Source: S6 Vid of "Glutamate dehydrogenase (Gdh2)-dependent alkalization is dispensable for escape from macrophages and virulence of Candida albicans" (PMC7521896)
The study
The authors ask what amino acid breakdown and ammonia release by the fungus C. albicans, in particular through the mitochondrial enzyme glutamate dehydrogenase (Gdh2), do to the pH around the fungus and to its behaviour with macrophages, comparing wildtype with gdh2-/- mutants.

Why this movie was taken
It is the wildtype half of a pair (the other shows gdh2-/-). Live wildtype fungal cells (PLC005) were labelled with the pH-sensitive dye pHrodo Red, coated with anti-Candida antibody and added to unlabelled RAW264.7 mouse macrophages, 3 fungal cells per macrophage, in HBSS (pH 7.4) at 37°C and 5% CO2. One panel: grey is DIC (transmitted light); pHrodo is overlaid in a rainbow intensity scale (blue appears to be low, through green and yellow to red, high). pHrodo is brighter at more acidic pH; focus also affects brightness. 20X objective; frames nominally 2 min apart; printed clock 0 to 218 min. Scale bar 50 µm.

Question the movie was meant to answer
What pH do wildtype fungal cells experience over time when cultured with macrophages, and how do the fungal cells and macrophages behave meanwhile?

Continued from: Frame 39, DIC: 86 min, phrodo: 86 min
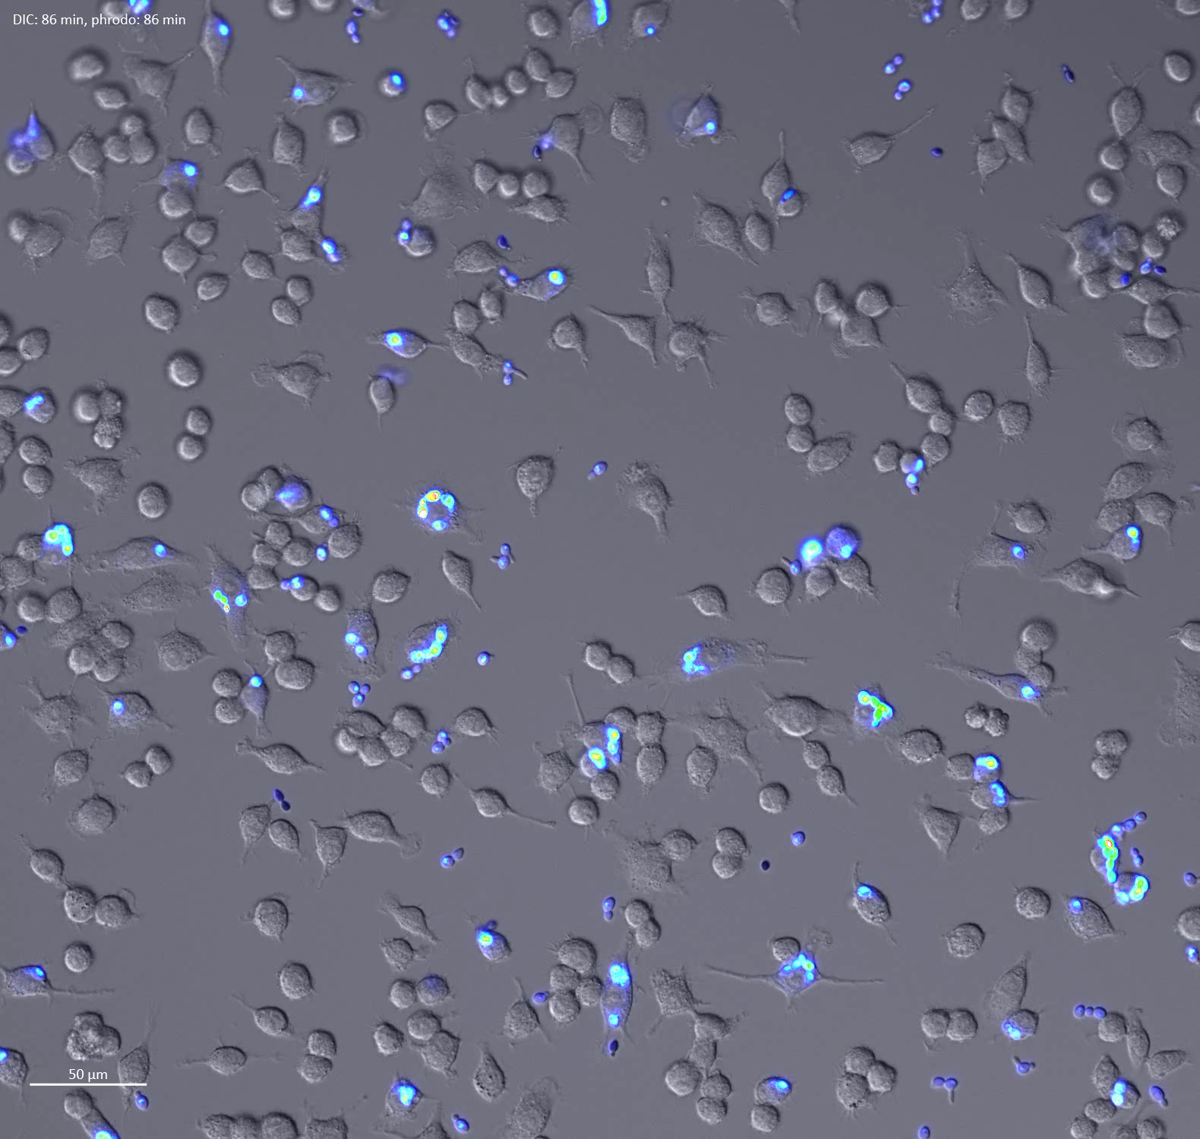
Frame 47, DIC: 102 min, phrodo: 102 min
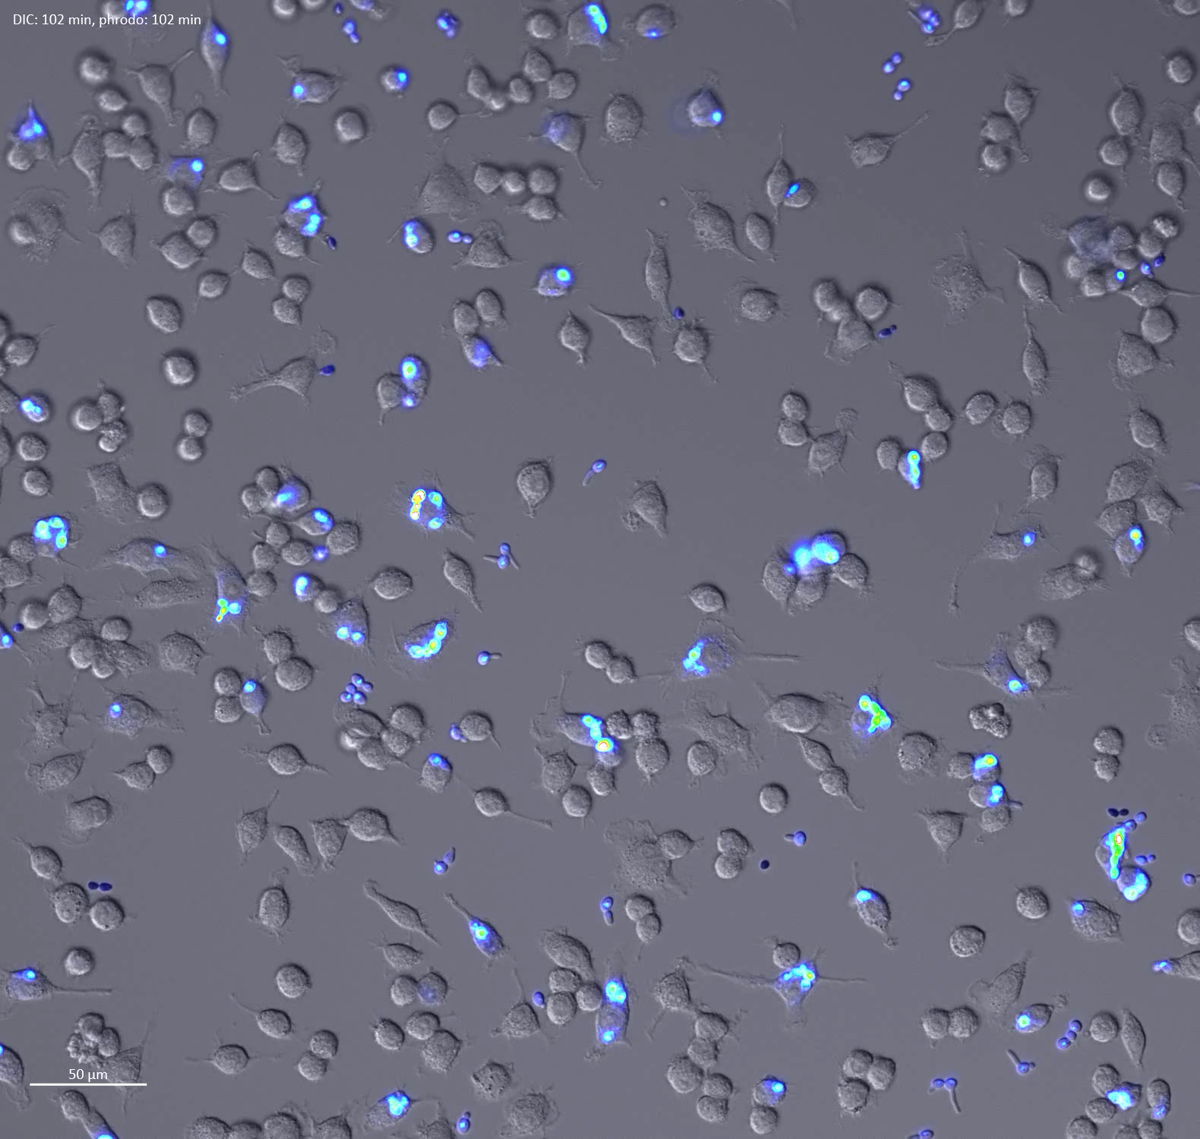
Wildtype fungi outside macrophages are now filamenting, and macrophages can swallow them at this stage. The doublet right of the ring-containing macrophage, the single yeast below it and others near the lower right carry unlabelled tubes that lengthen steadily while their mother cells stay dim. In the upper centre, the macrophage that touched the drifting pair spreads over it from about 88 minutes and has drawn it into its body by 94–96, with a short projection remaining. Right of centre, the germinated pair taken up earlier is now brightly labelled, so bearing a short tube does not prevent acidification.

Uptake of yeast continues. Left of the upper centre, a macrophage with one bright phagosome contacts dim yeast between it and a neighbour by about 94 minutes, and the new cargo is brighter by 100.

The ring cargo remains strongly pHrodo-positive, but the second macrophage of the lower-right clump now behaves differently. Two of its yeast, bright through 98 minutes, weaken by 102 while its outline stays sharp and the bright chain next door does not change. Those phagosomes may be losing acidity. Ammonia, membrane leakage or rotation of the yeast could each explain it; in other work growing hyphae breach the phagosome (PMC6134096), and a new tube from the neighbouring chain is approaching.

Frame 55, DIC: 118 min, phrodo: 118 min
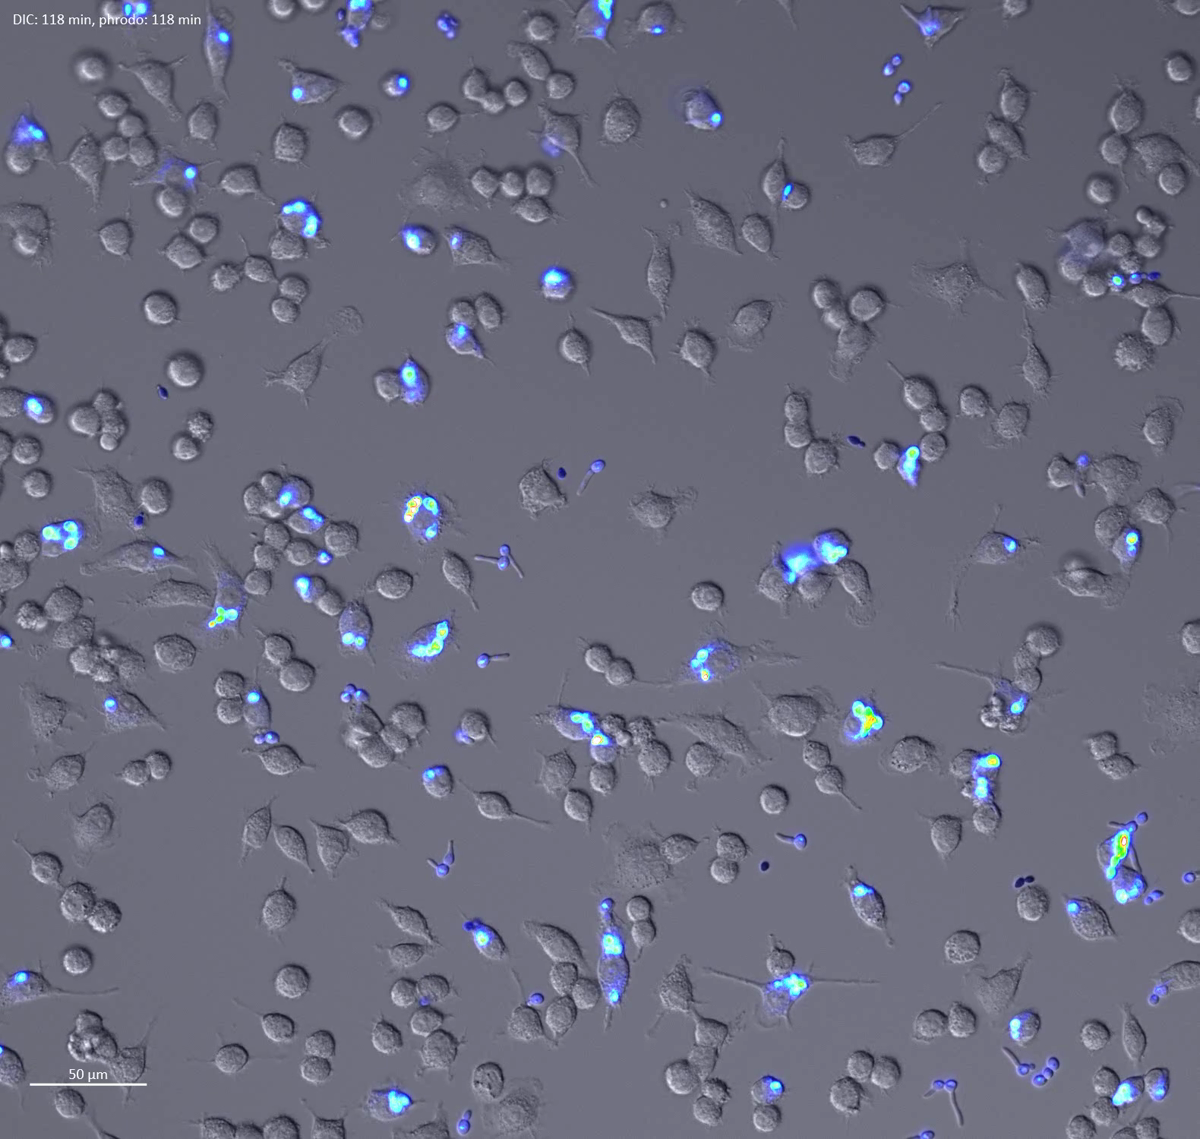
Fungi outside macrophages are clearly filamenting: the doublet right of the ring-containing macrophage and single yeast above and below it extend thin tubes, about 9 µm long on the lower one. Each mother cell stays dim while its tube elongates, so this growth does not need an acidified compartment. The very dim, free yeast mostly drift or stay compact; one brushing a macrophage leaves still dim, so the germ-tube switch is not uniform.

Macrophages still catch such cells. Near the bottom centre, one stretches toward a projecting yeast by 112–116 minutes, and cargo at its base stays bright while the new catch stays dim. The germinated pair swallowed in the upper centre is sharper and brighter by 114–118.

Ring cargo keeps its strong pHrodo signal. In the second macrophage of the lower-right clump, however, the strongly labelled area keeps shrinking, and a tube growing from the neighbouring chain reaches this cell by about 110 minutes. This is the clearest loss of phagosomal signal so far, and hyphal disruption is as plausible as ammonia.

The macrophage right of centre that swallowed a germinated pair turns irregular and blebby from about 106–108 minutes, with a tube tip still projecting until about 112. That may be the first damage, but a blebbed cell without visible fungi lies nearby, so fungal killing is not established.

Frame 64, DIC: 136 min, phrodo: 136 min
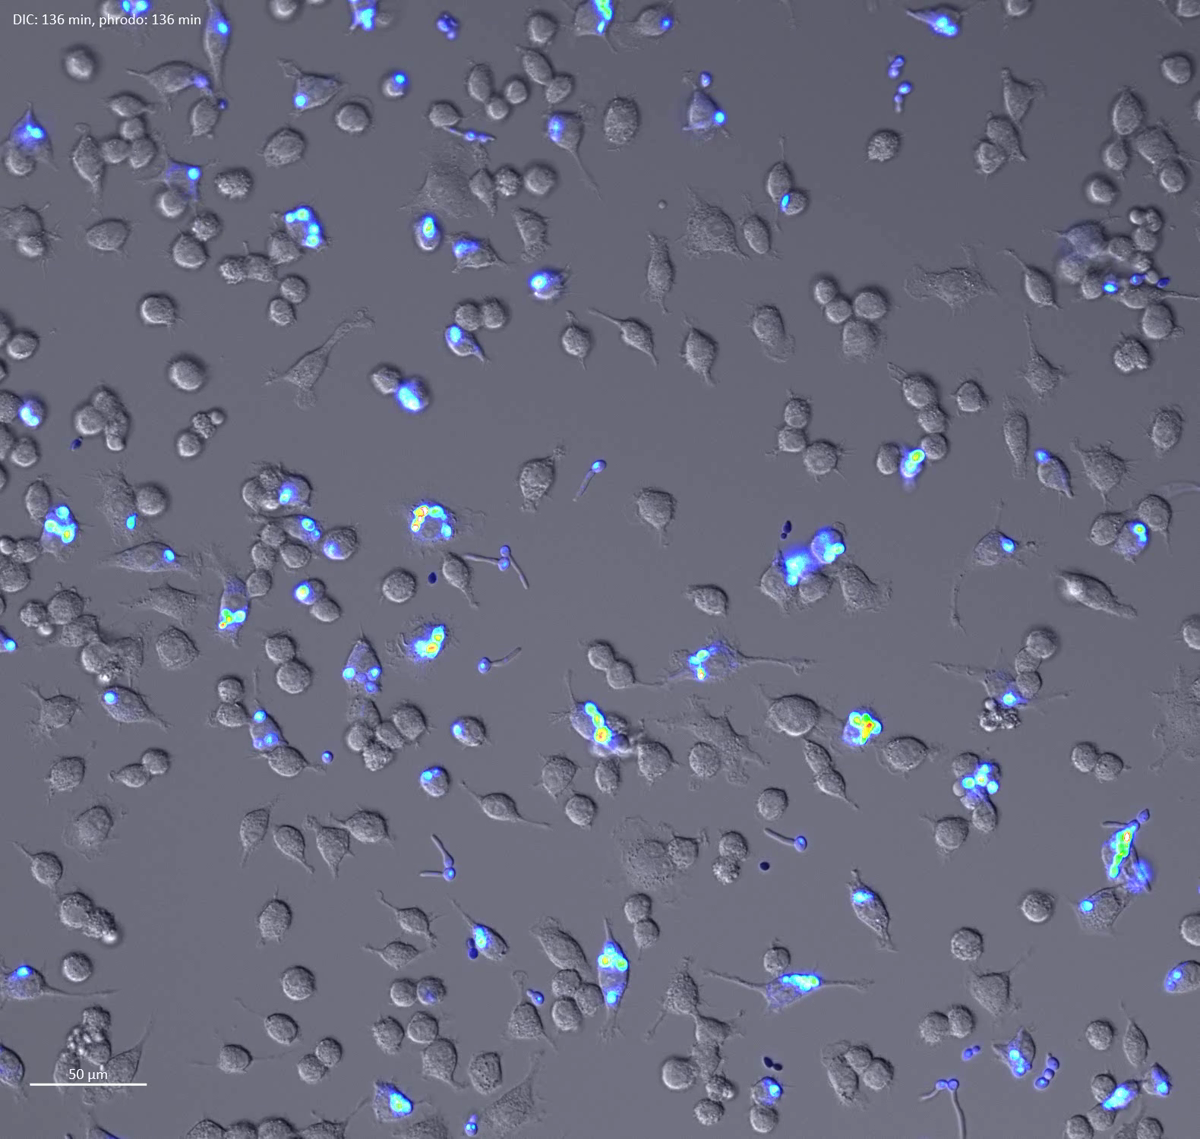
Macrophages keep catching and acidifying wildtype yeast, while free fungi continue to filament. Left of the ring-containing macrophage, a very dim yeast at a spread macrophage's edge becomes bright between 120 and 122 minutes, again consistent with rapid phagosome sealing and proton pumping. Below that group, a macrophage already holding two bright yeast stretches to a three-cell cluster by about 128–130 minutes; one yeast breaks free at 132, and the rest lie against its body by 136. The new catch is still dim while the older cargo stays bright, so acidification is specific to each compartment rather than shared by the whole cell.

Outside, the doublet and the single yeast below it extend their unlabelled tubes further, the latter to about 15 µm, and their mother cells stay dim.

Ring cargo remains strongly pHrodo-positive. The second macrophage of the lower-right clump ruffles at about 122 minutes, then loses its round shape as the tube from the neighbouring chain extends across it, and by 136 none of its cargo shows strong signal. The yeast have also left focus by then, so only the earlier weakening can be read as rising pH.

Blebbing becomes clearer right of centre beside a fungus-containing macrophage, but blebbed cells without visible fungi also persist, so fungal killing remains unproven.

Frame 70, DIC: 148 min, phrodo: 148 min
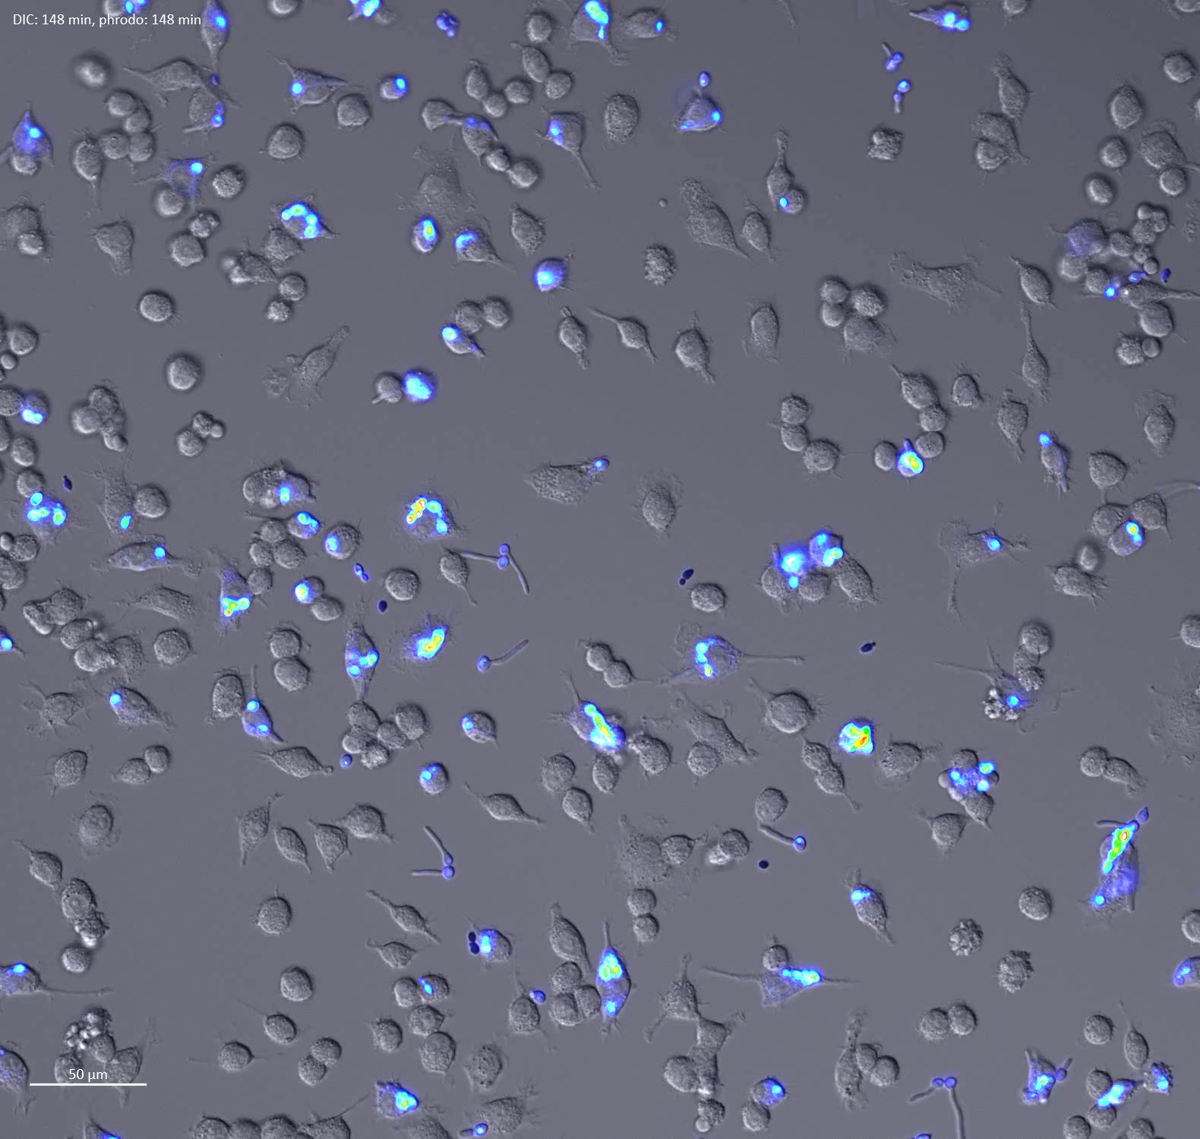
Macrophages are now hunting fungi with long germ tubes. Above and to the right of the ring-containing macrophage, a fungus-free macrophage stretches toward the single yeast with a germ tube, reaches it by about 144 minutes, and overlies the tube by 148. The mother cell at its far edge stays dim, so this is probably binding or partial engulfment before a phagosome seals; a long tube may delay closure.

Ordinary yeast are handled faster. The small cluster gathered at 136 minutes is inside its macrophage by about 140, and one of its yeast is bright by 146–148, so proton pumping follows capture within roughly 10 minutes. Near the lower right, a loaded macrophage draws in the dim chains beside it by about 146 minutes.

Ring cargo stays strongly pHrodo-positive. The cluster in the blebbing group above the lower-right clump dims from about 146 minutes as its yeast shift; focus or compartment leakage could explain this as well as ammonia. A spread macrophage without visible fungi rounds up and turns knobbly, and a rounded neighbour does the same. They may be stressed or entering division, so prey is not needed for this change.

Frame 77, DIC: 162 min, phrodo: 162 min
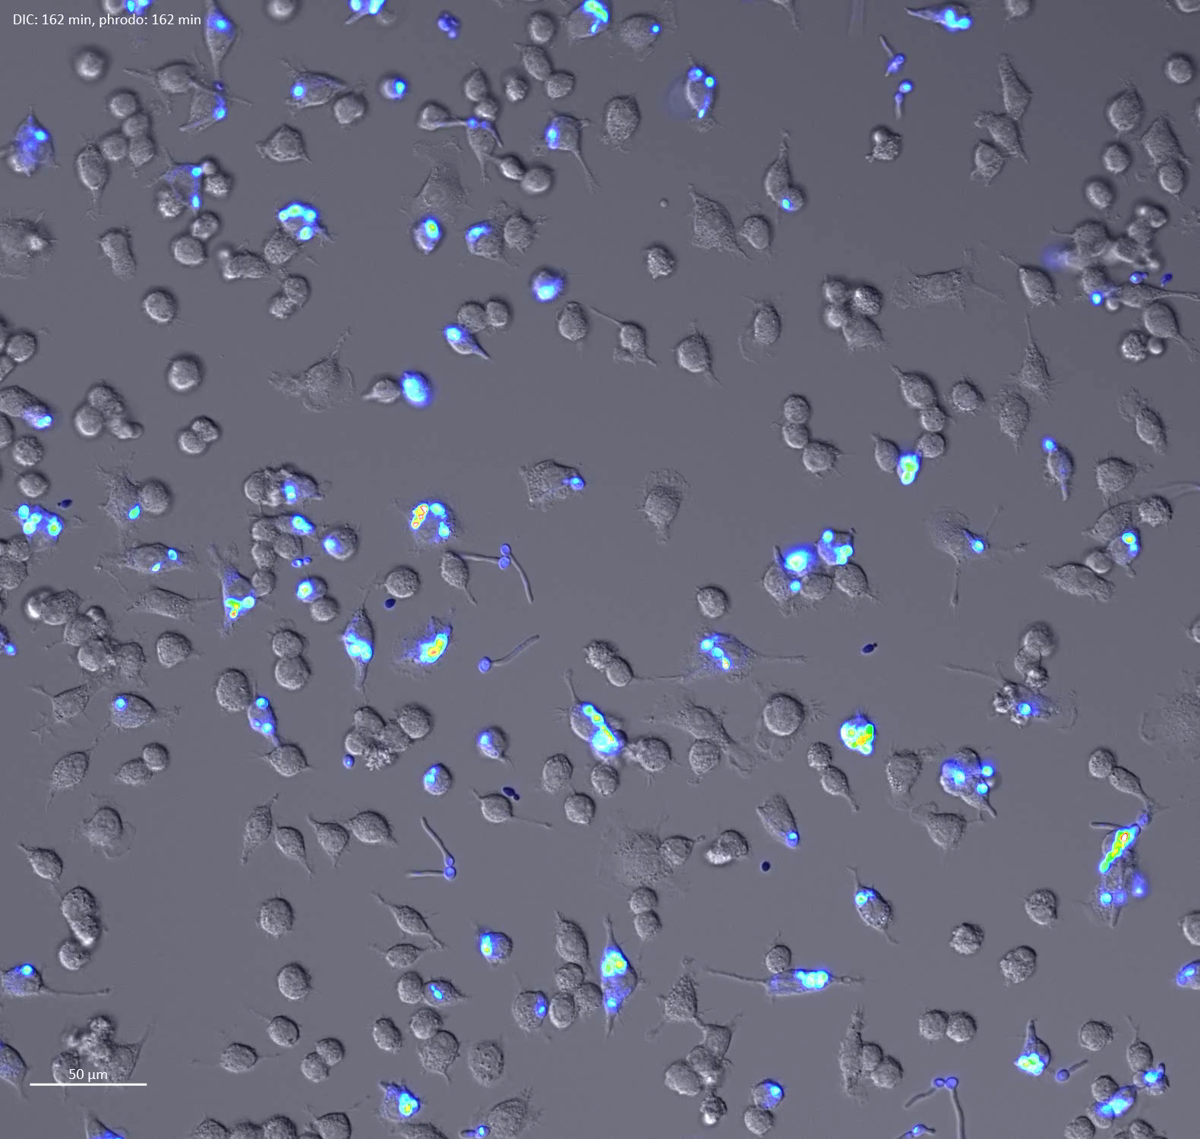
Macrophages are now drawing long-tubed fungi into their bodies, but these acidify slowly. The single tube-bearing yeast overlain at 148 minutes now sits within its captor's outline, yet its peak signal is little changed. Lower down, a macrophage covers another germ tube by 150–154 minutes, reaching the mother cell, which is modestly brighter by 162. Ordinary yeast here have switched within 2–4 minutes, so a long tube probably delays sealing or acidification without preventing it. The unlabelled tube wall reports no pH, so complete enclosure remains uncertain.

Ordinary catches mature. The cluster gathered below the ring-containing macrophage is fully bright by about 154–156 minutes. The dim yeast on a macrophage tip at the upper centre is now within the cell outline and brighter, and the chains gathered near the lower right form a compact, strongly positive cluster. Beside that cluster, another free yeast carries a short tube.

Free mother cells stay dim while the single yeast's tube lengthens by about 4 µm. Ring cargo remains bright, still without visible net neutralisation. In the blebbing macrophage at right, fungal signal becomes weaker and more diffuse, possibly through membrane damage, though focus could contribute.

